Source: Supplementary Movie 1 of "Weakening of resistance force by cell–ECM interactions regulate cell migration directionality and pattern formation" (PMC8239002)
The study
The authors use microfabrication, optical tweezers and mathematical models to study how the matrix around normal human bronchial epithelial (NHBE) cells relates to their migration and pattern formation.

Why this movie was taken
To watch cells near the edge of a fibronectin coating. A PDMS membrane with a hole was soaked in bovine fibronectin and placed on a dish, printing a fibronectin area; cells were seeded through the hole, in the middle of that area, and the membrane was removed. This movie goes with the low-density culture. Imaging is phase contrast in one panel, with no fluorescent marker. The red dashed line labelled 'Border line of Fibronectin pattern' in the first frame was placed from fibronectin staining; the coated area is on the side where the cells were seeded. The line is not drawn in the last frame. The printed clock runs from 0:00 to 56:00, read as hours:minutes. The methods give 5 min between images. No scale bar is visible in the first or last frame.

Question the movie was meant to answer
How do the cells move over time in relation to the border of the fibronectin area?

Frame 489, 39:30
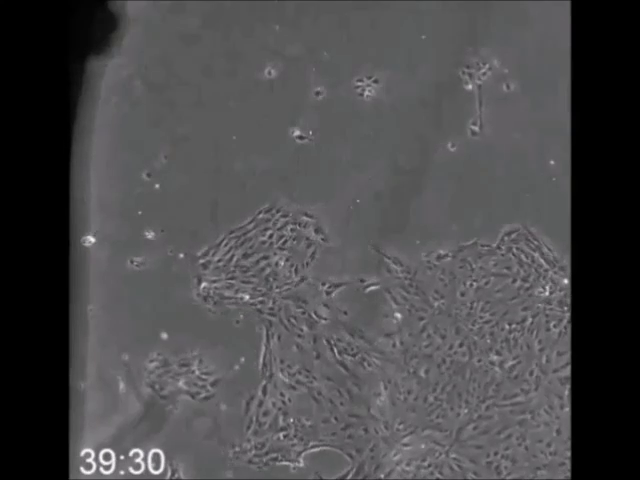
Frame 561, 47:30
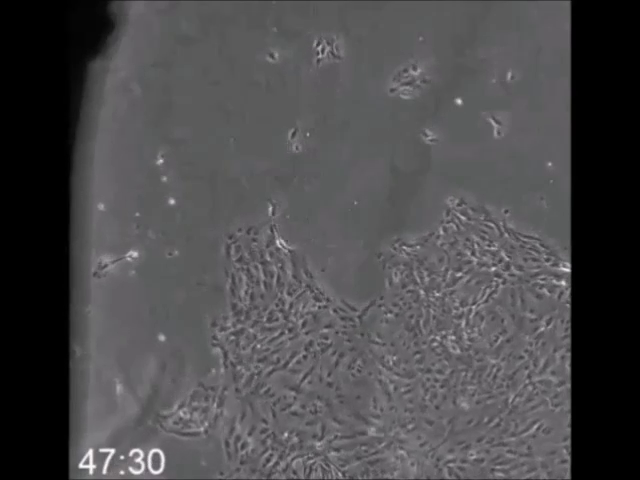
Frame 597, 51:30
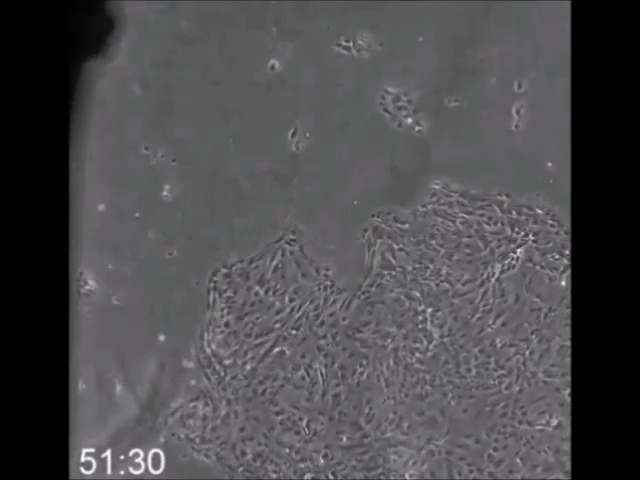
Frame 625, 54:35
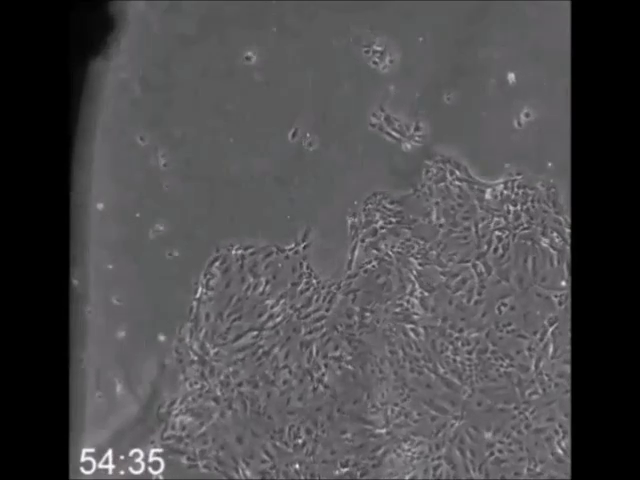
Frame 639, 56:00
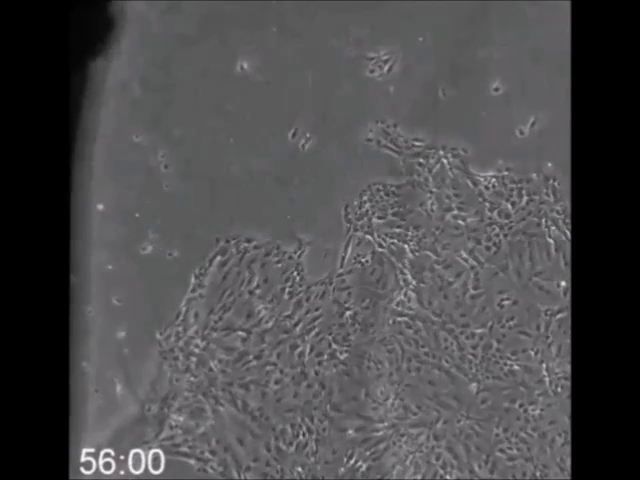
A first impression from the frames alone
The late sheet divides into thick ridges, compact islands and very flat areas. Seen: after about 40:00 the interior is no longer an even cobblestone. A curved band of bright elongated cells borders the bulge by 43:15-45:15. Bright oblique ridges run through the sheet at 47:00-52:20. By 54:10-56:00 small knots of compact dark cells sit among broad, pale areas with few visible cell bodies. The notes follow the outer edge and do not explain this. Phase brightness suggests local thickening. Inference: tension lines, overlapping cells, remnants of fused groups, or a mixture of small proliferative cells and large flat cells could produce it. In effect, cord-like order may reappear inside a confluent layer.

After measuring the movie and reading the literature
Airway cell sheet grows patchy, not clearly divided
Late in one movie a spreading airway-cell sheet shows bright streaks that travel with the cells, a few small tight clusters and smooth patches, but measurements do not show that the sheet as a whole divides into separate zones.

The tests that would settle this, height maps, markers and lineage tracking, cannot be run on this movie, and the convergence test came out clearly positive in only 1 of 3 time windows. So cause is untested.

What is seen, in one sheet: one oblique bright band of elongated cells in the right block around 47-53 h, two small knots of dark cells lasting through the final hours, and pale areas with few visible cell bodies. The knots were chosen by eye and could not be followed back.

The bright structures belong to the tissue. In 7 of 7 overlapping frame pairs, bright texture carried along the measured cell flow matches itself hours later (0.35-0.54), while at fixed positions it hardly does (0.04-0.13). Fixed shadows or dish marks cannot explain this, although a compression grid appears locally.

Does an even sheet divide? Some measures rise late. In the right block, texture variation goes from 0.25 at frames 441-509 to 0.31 at 585-629, and the largest bright patch reaches 710 px at 585-605, against 216-479 px before 561. A taller block peaks at 0.35, without an earlier baseline. Very bright pixels in the sheet rise from about 0.9% to 1.5%, having been 1.1% at the start of the range. Other measures do not support division. The block was similarly patchy at 393-437 (0.29-0.30), though part of that may be a closing gap; the bright patch shrinks again to 246 px; and clustering of strong nuclei has no steady trend (0.24, 0.31, 0.24, 0.29). Blob density stays at 84-93 per 10,000 px. Pasted patches raised texture variation from 0.24 to 0.31-0.42, so the measure can detect such patches.

My best reading is ordinary patchiness of primary cells: flat cells beside less spread or elongated ones, sheared into passing streaks, with phase halos at borders. One group in Movie 9 shows such lamellae, borders and overlaps, and Movie 4 looks streaked at 42 h. None of the four other movies opened reaches this age, so repetition is untested.

The paper uses Movie 1 for the fibronectin border only; Fig. 1e clips the main sheet. Fig. 2g shows a thin monolayer at 24 h without gel, which weakens but does not exclude later overlap. Small-compact and large-flat cells are known from keratinocyte colonies, and interior density patterns from MDCK sheets. What remains new is a descriptive NHBE example. Interest is low.

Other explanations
1. Convergent flow piles cells into ridges (about 15%). Only 1 of 3 windows clearly fits: log-area difference bright minus flat 0.107 (567-597, shift-null p 0.012), 0.064 (609-639, p 0.062), -0.035 (549-579, p 0.73), uncorrected for three windows; bright regions were themselves expanding in all three. Divergence-texture rho -0.12, 0.00, -0.23, -0.20, samples not independent.
2. Mixture of small proliferative and large differentiated cells (about 12%). Resembles keratinocyte colony types; no marker or lineage test possible here.
3. True second layer or cord-like tissue (about 8%). The paper's z-stack shows a thin monolayer at 24 h without gel, but nothing at 43-56 h; phase brightness is not height.
4. Focus, lighting or compression as main cause (about 5%). Features move with cells; empty-patch texture stays mostly 4.2-5, briefly 6.4. A compression grid does appear locally at 609-615, and focus inside the sheet was not measured separately.
Remnants of fused islands: not tested.

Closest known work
PMC3628097 (opened, passages): nearest. Human keratinocyte cultures hold colonies of densely packed small cells and others of large flattened cells. Same: compact-small versus large-flat contrast in primary epithelial culture. Differs: separate skin colonies, not patches in one moving bronchial sheet. Left as new: only a descriptive NHBE example.
PMC7498264 (opened, passages): expanding MDCK sheets form vortices and an interior density minimum. Same: interior pattern in an expanding sheet. Differs: millimetre scale, cell line, no ridges or knots described in the passages read.
PMC4306969 (not opened, abstract): NHBE-type branching from cell-concentration gradients in 3D.
PMC10151827 (not opened, abstract): bronchial basal-cell elongation during unjamming.

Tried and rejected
First nucleus detector took in faint minima; its quadrat clustering, nearest-neighbour spread and coherence (0.27-0.44, highest early) gave no late trend and is not proof of absence. First sheet mask swallowed empty dish in many frames; replaced in a check. Convergence maps inconclusive. Texture numbers across movies are not comparable: scale, contrast and loose bright cells differ.

